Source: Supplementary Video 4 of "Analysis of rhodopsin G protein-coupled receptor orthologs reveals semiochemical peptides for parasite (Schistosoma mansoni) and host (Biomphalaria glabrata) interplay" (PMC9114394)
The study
The authors look for rhodopsin-type GPCRs shared by the parasite Schistosoma mansoni, at its free-swimming miracidium stage, and its snail host Biomphalaria glabrata, then test candidate ligands of these receptors on swimming miracidia.

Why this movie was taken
It is the behaviour assay for synthetic sulfakinin (SK), a neuropeptide known from the snail. About 30 miracidia, isolated about 2 h after hatching, swim in MilliQ water in a Petri dish; 2 µl of test solution is added to the centre. Inverted compound microscope, colour camera, no fluorescent marker described. Single view, labelled "Sulfakinin". SK was tested at 100, 10 and 1 µM; which one is shown is not stated. The supplement says the movie covers before and after addition; where the addition falls is not marked in the first and last frames. The paper does not explain the red streak seen in these frames. The assay was filmed at 15 frames per second for 1 min before and 1 min after addition; no clock or scale bar in these frames, and many frames are repeats. Stated field of view 2.500 × 1.875 mm.

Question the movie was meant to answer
Does the swimming of miracidia differ before and after sulfakinin is added, and if so, how?

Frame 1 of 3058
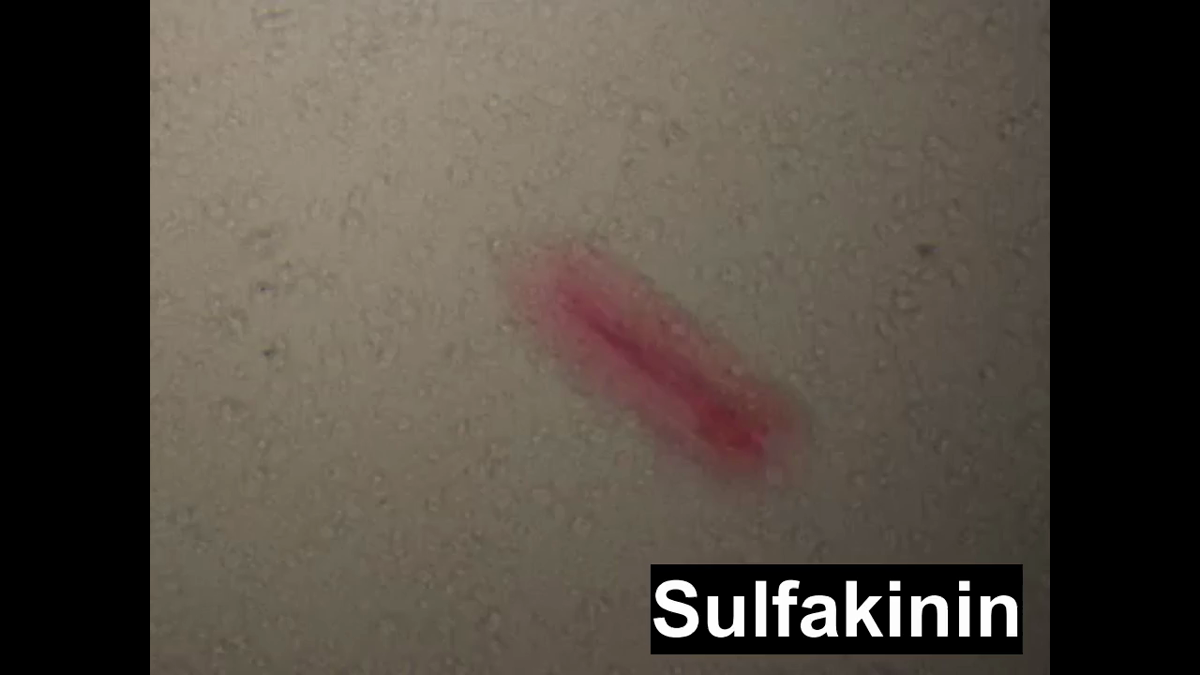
The miracidium is a free-swimming larva, typically about 0.15 mm long, that does not feed and must find a snail within hours on stored glycogen. From other work, its cilia, carried on epidermal plates, drive rapid forward swimming, while body-wall muscle bends it into turns. Sensory papillae, concentrated at the anterior end, feed a central neural mass, so a snail-derived chemical can change speed, turning or body shape. Sulfakinin belongs to the cholecystokinin-like peptides, which act in other animals through rhodopsin-type GPCRs. The experiment asks whether the larva detects this host peptide, presumably through such a receptor, and swims differently.

At this moment no miracidium can be identified with confidence. The few dark specks beside the central streak would be about 30 µm or less at the stated field width, small for a larva, and a single frame cannot show whether they swim. A nearly empty field is no sign of inactivity: about 30 fast swimmers share a dish far larger than this view. The fixed-looking streak is probably a pen mark locating the dish centre, though a dyed drop cannot yet be excluded, so it does not show that peptide is present. If this is the start of the pre-addition minute, the larvae should be swimming unstimulated, and their passages through the field will set the baseline.

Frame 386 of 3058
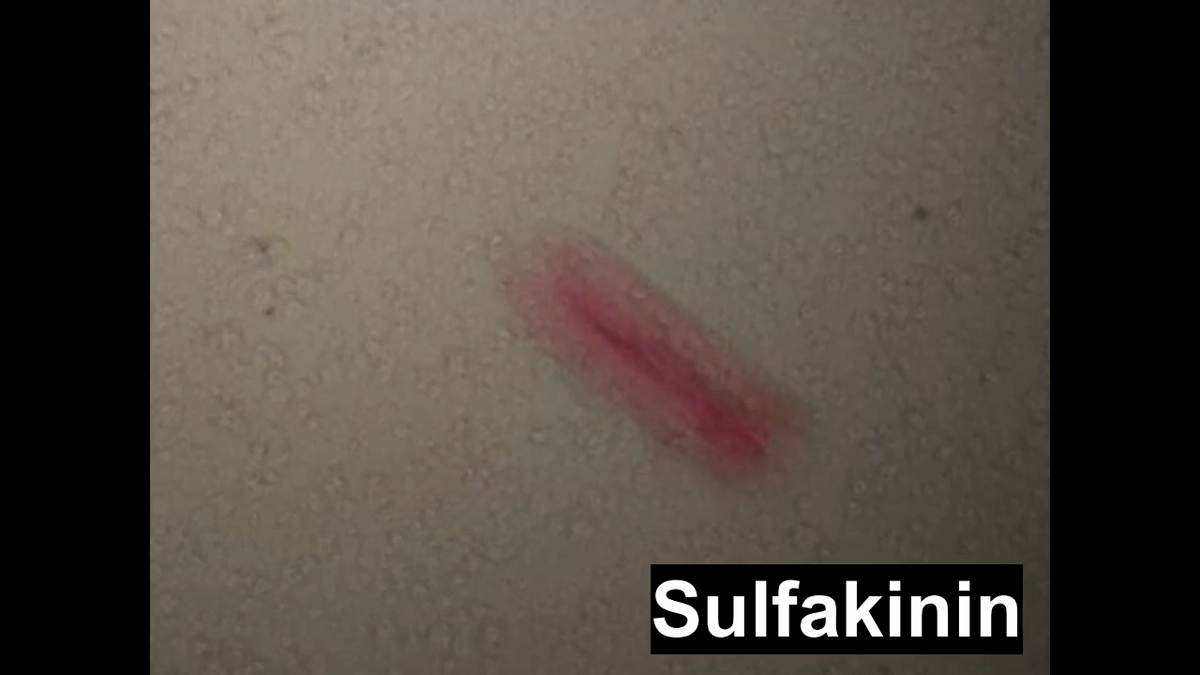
A single miracidium has dipped into the far edge of the field, about 2 s into the clip, and left within half a second. It is roughly 0.14 mm long and extended. It turns near the edge instead of crossing, so it gives almost no baseline speed. For the rest of these 15 s no larva enters. About 30 larvae share a dish far larger than this view, so an empty view fits active larvae exploring elsewhere. In spring water, freshly hatched miracidia have been clocked at about 2.2–2.4 mm/s [PMC3040701], fast enough to cross this field in a second or so.

The specks flanking the streak are not larvae swimming under their own power: all three move the same way, by about 0.1 mm, at a slow and steady pace, as particles carried passively by drifting water would. The streak keeps its place and outline meanwhile, which strengthens the pen-mark reading and argues against a dyed drop, which should move or spread.

Nothing here signals that sulfakinin has been added: no abrupt current sweeps the particles. This is probably still the pre-addition minute, with any peptide receptors on the larvae not yet exposed to it.

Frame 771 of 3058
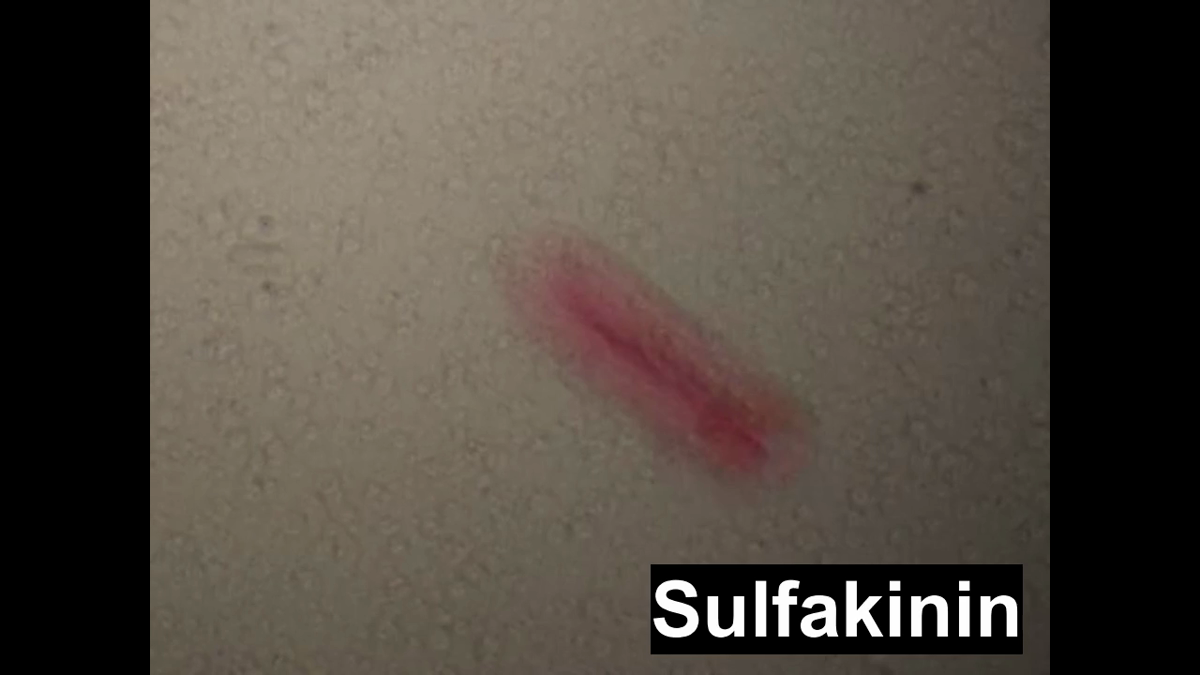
A miracidium now gives the first clear baseline path. It enters on the side of the paired specks, passes close to them, bends its course through roughly 90° and leaves by a neighbouring edge about 1.3 s later. Its slender, straight body, about 0.13–0.17 mm long including motion blur, is that of an extended larva in normal swimming posture.

The larva is slow as it enters the bend, below 0.7 mm/s, then straightens out at about 1.0–1.4 mm/s. This is what would be expected if body-wall muscle steers while the cilia keep driving it forward, although neither is resolved here. The specks shift together by only about 0.07 mm over the whole interval, so drift cannot explain the passage.

The field had been empty for about 24 s before this visit, so long gaps belong to the unstimulated state. The slow drift continues without a surge and the streak is unchanged, so there is no sign that peptide has been added. Larvae pass through the centre without lingering, and even an undisturbed larva can turn sharply.

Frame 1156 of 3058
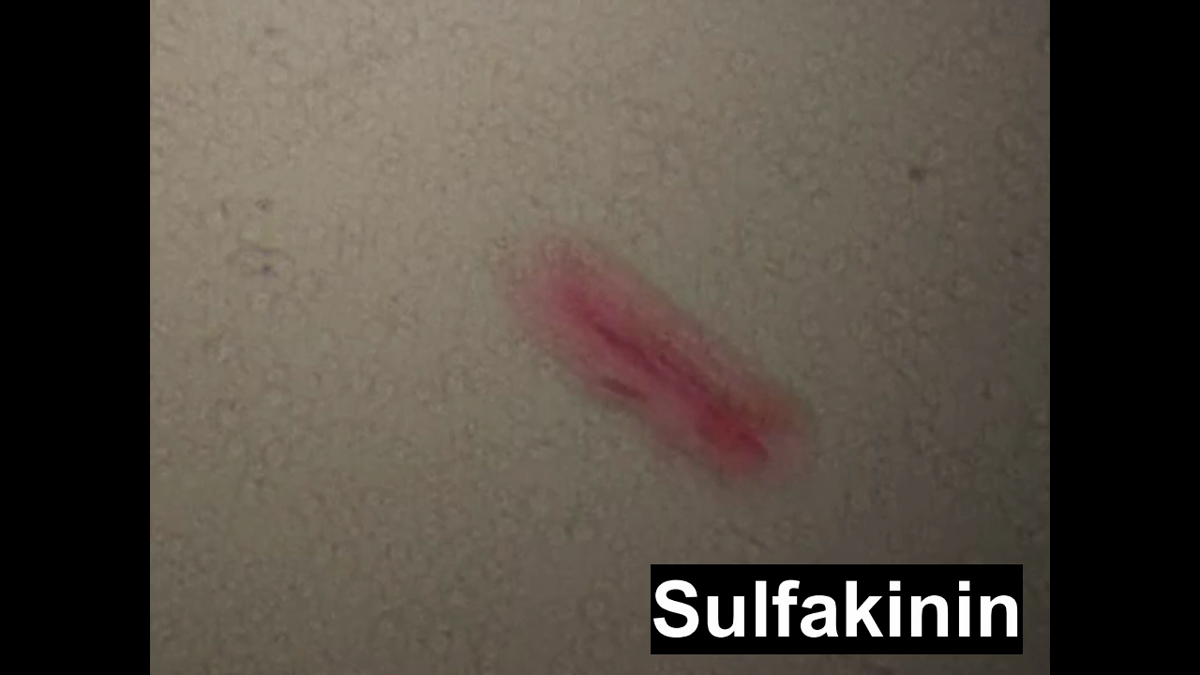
Miracidia are crossing the centre more often, and three passages now give a usable baseline. One larva enters near the label, turns through about 90° and swims out at the far edge at roughly 0.9 mm/s. About a second later another crosses the whole field diagonally, almost straight, at about 1.2 mm/s. The third came in from the far edge less than 1.5 s ago and now overlaps the streak's edge, still swimming a straight course at about 1.15 mm/s. It is therefore in transit, not lingering at the centre.

The bodies are slender, about 0.12–0.15 mm long, so these larvae are extended. Some outlines are doubled, which fits fast swimming recorded across blended frames.

The suspended specks move only about 0.04–0.05 mm, less than in either earlier interval, so the water is settling and cannot be carrying larvae in and out. There is no surge from an added drop, and the streak neither spreads nor shifts as the larva overlaps it. Unstimulated larvae thus cross at about 1 mm/s on mostly straight paths with an occasional sharp turn, and show no attraction to the mark.

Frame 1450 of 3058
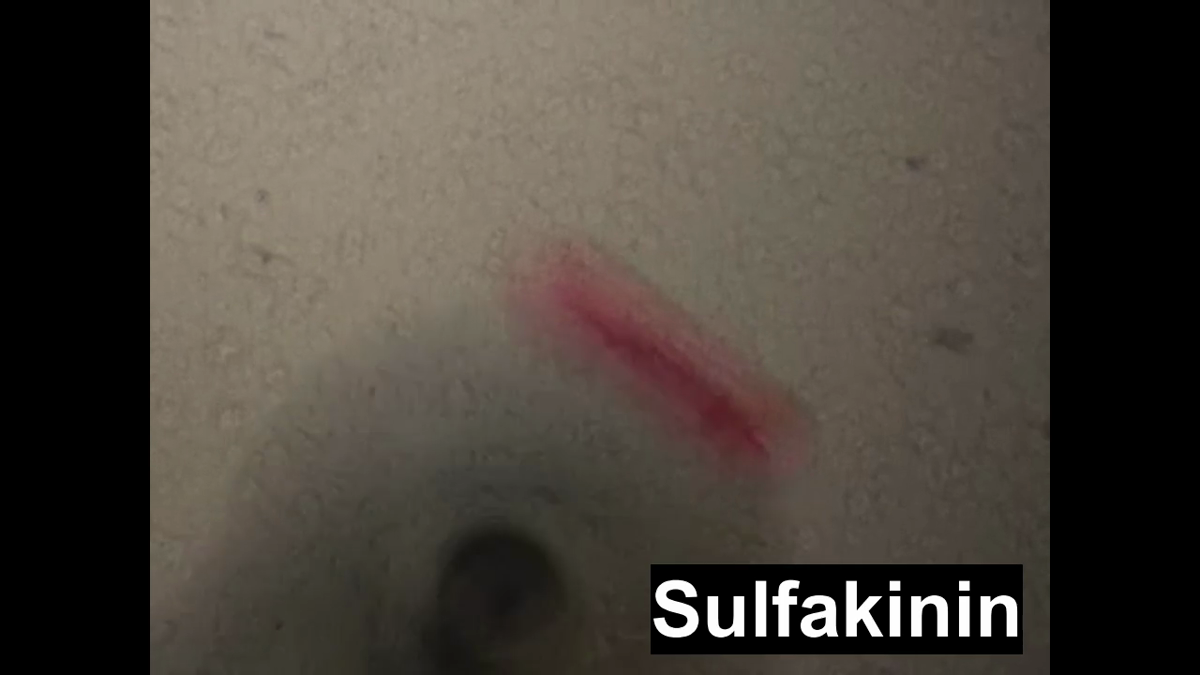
The baseline period is ending, and the larvae are probably about to meet sulfakinin: a broad shadow with a dark round core has just appeared, most likely an out-of-focus pipette tip over the dish. The specks have moved only about 0.03 mm, with no surge, so release of a drop is not evident.

The larva that was over the streak continued straight across and left the field. After about 7 s with no visitor, two miracidia were in view together. One entered beside the paired specks, wavered there for under a second at as little as 0.4 mm/s, then resumed a nearly straight course; it averaged about 0.8 mm/s. The other came in from a different edge at about 1.2 mm/s and bent its path by some 50°. They passed close to each other by the streak and both headed for the far edge, and the slower one, about 0.11 mm long, is still in view beyond the streak.

Unstimulated larvae therefore vary in speed and sometimes hesitate or turn. These two were already on their way when the pipette arrived, so their heading cannot be called a peptide response. Any later change could also reflect the added liquid's flow or shading.

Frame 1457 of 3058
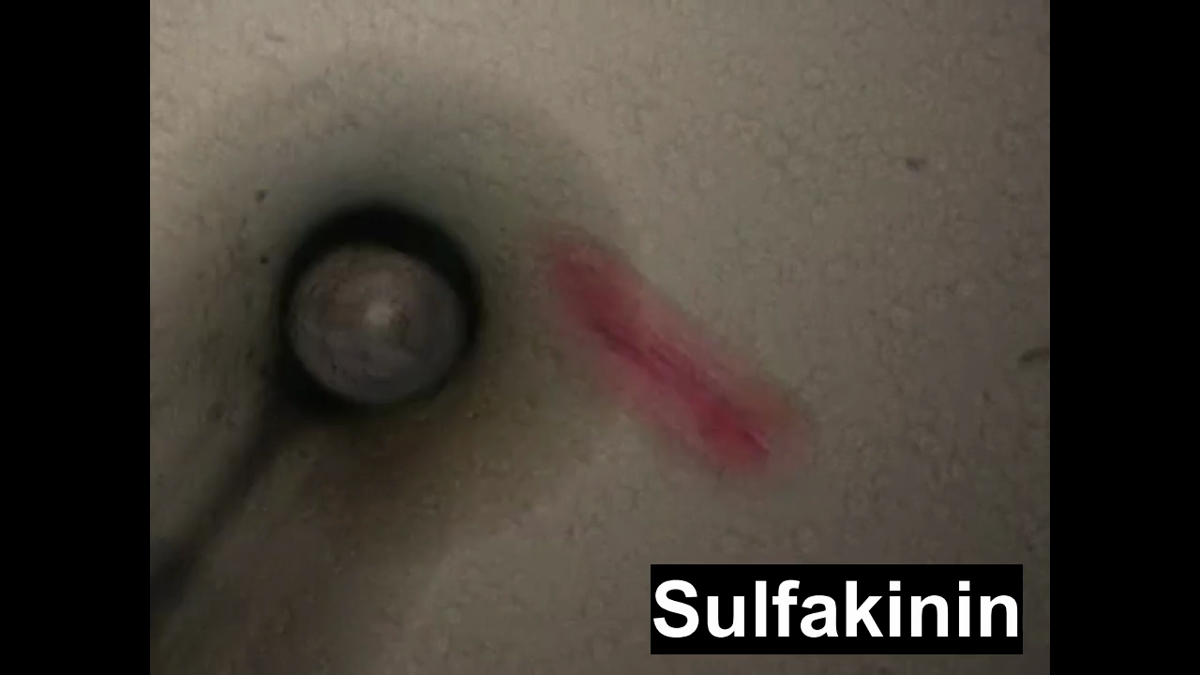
The dish centre is about to receive its dose, but nothing yet suggests that the miracidia have met sulfakinin. The pipette reading now holds: the tip has come into view beside the streak as a dark ring about 0.5 mm across with a paler core. Two specks within roughly 0.1 mm of its rim stay almost in place, as does one across the streak, so no jet of liquid is moving the water. Whether the tip has touched the surface is unclear.

The blurred larva seen a moment ago has probably moved about 0.24 mm to the far edge of the field, past specks that did not move. If it is the same animal, it is swimming actively, at roughly 0.8 mm/s if the clip spans two minutes. It is heading away from the tip, but its distance and the lack of flow make a peptide response unlikely; it is probably just finishing a transit. The streak's altered outline fits tip shading rather than spreading dye.

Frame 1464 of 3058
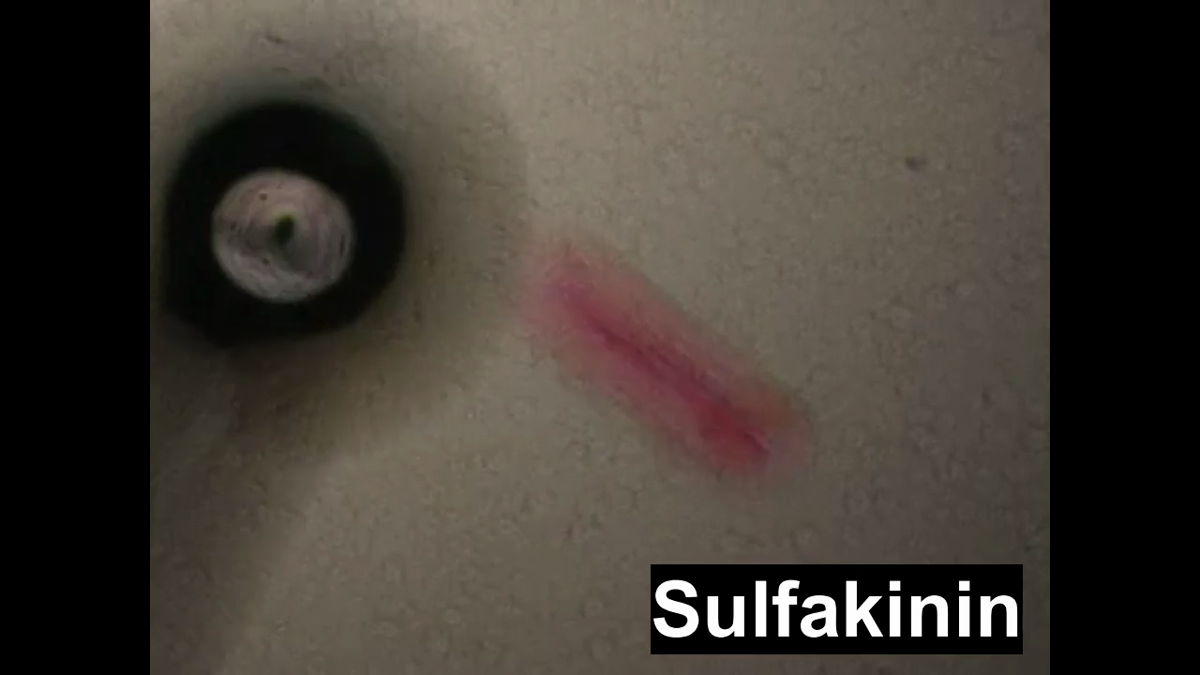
The miracidium at the far edge has completed its transit, and no larva can now be identified in the open part of the field. Its exit fits continued swimming: at the earlier estimate of 0.8 mm/s, it would clear the edge well within this interval of about 0.3 s. Its departure therefore needs no response to peptide.

The pipette tip, or a drop hanging from it, has shifted about 0.35 mm away from the streak, and its dark ring has thickened, probably through a change in height or in the curved liquid surface. It now lies over the two specks beside its former rim, yet they show through its pale core almost exactly where they were. The water around them is therefore not being swept, and delivery is still not evident, although gentle contact at the surface cannot be excluded. Even after release, sulfakinin would diffuse only tens of micrometres in a second, so larvae would probably meet it by swimming into it or through mixing.

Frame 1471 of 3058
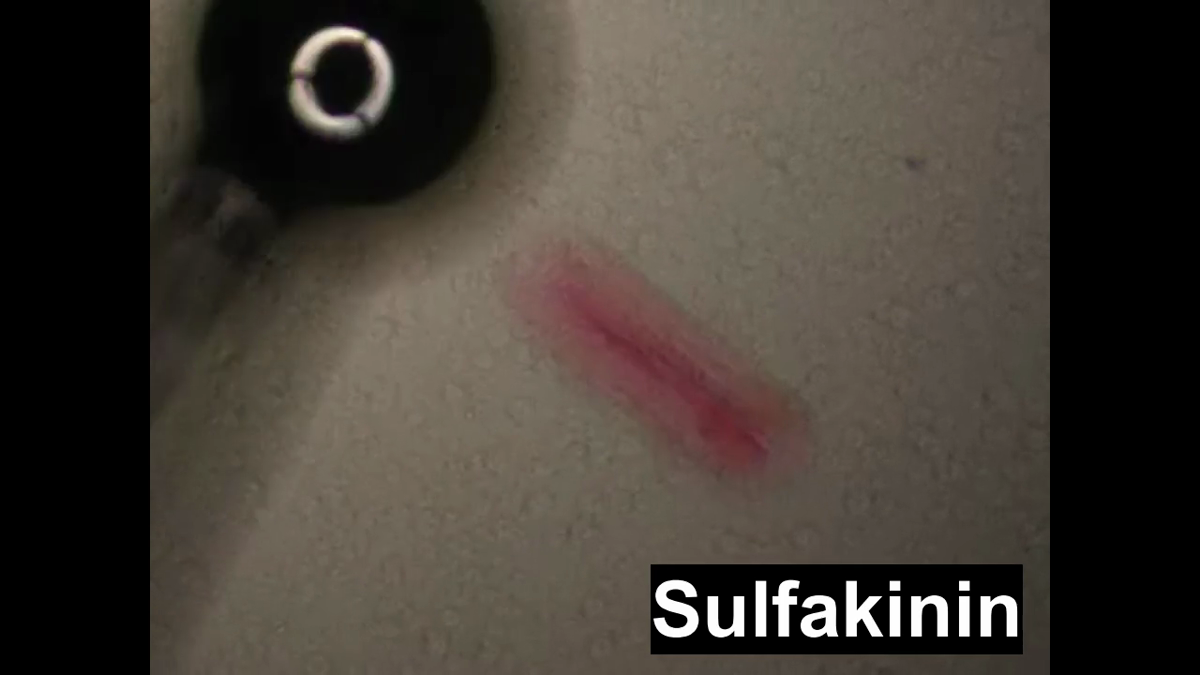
No miracidium enters the open part of the centre during this roughly 0.3 s, so the larvae show no response, and any beneath the tip would be hidden. With passages this sparse, so brief a gap says nothing about avoidance.

What is changing is probably a drop growing on the pipette. The tip has moved about 0.4 mm, its pale core has given way to a thin, broken bright ring, and the surrounding dark disc has widened to about 0.8 mm, as a hanging drop refracting the light would look. Water curving up around a tip that touches the surface would look similar, but the fine granules in the uncovered water keep their places, so the liquid has probably not been touched yet. A sphere of this size would hold less than the full 2 µl, unless the true scale is wider than stated.

One speck formerly seen through the core stays within about 10 µm of its place, as does the speck beyond the streak. Sulfakinin is therefore probably still on the tip, and exposure of the larvae has not visibly begun.

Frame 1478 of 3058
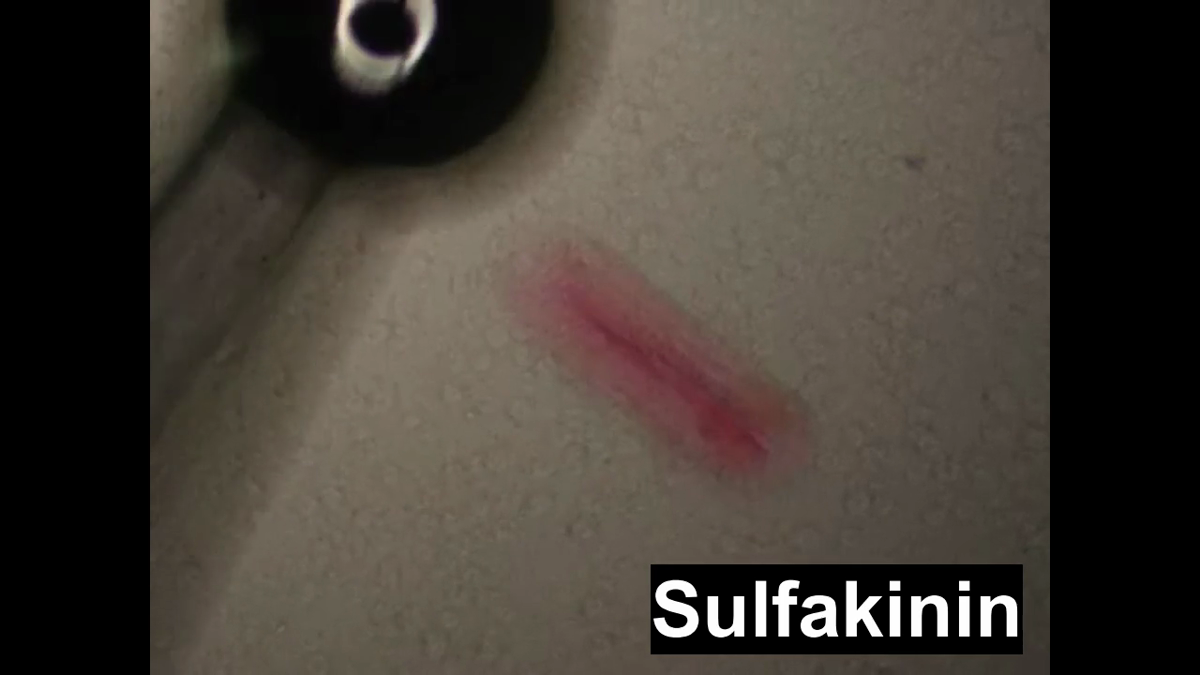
The miracidia still show no response to sulfakinin: none can be identified in the uncovered part of the centre during these roughly 0.3 s. A larva beneath the dark disc would remain hidden, so this short gap cannot be read as avoidance.

The pipette shaft is now clearer, as a straight, translucent band leading to the disc, so the device is being moved or tilted. The disc has shifted about 0.2 mm farther from the streak and spans roughly 0.9 mm, still widening, with its bright inner ring distorted. A hanging drop that is still growing explains this best. A water surface clinging to the tip is less likely, because the granules outside the disc have not been pulled toward it.

A speck beside the shaft and the one beyond the streak stay almost in place, so the tip's motion is not stirring the water at their depth. The peptide has probably not yet entered the water where the larvae swim.

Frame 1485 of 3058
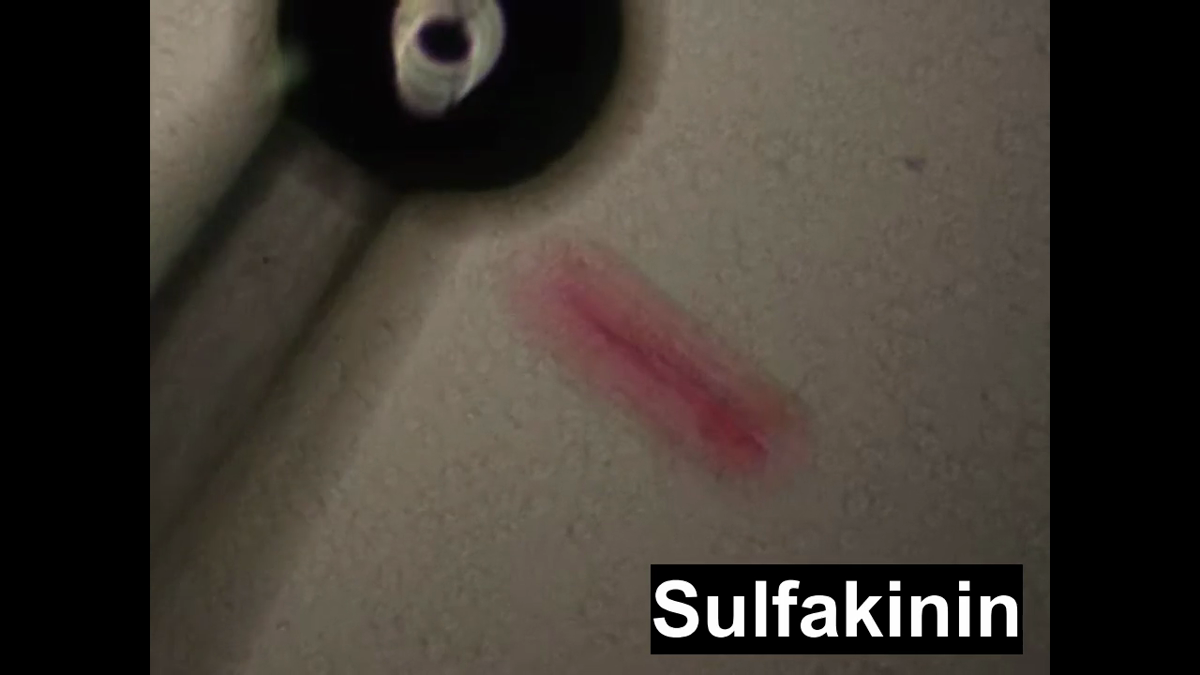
The water beside the pipette is still undisturbed, so the miracidia have probably not yet been given sulfakinin. The one speck of the pair that can be seen clearly through the shaft is where it was, within about 10 µm; its partner has simply been covered by the darker base of the tip. The speck beyond the streak has not moved either, and the fine granules outside the disc keep their pattern.

The disc has swung back about 0.2 mm toward the streak and is slightly wider, roughly 0.95 mm, so the tip is still being handled and the hanging drop is probably at its largest so far. All this shift came early in the interval, and what follows may be repeated frames.

No larva can be identified in the uncovered area, so swimming still cannot be compared with baseline. Once the drop is released, larvae near the tip would meet the peptide first, carried by local flow faster than by diffusion.

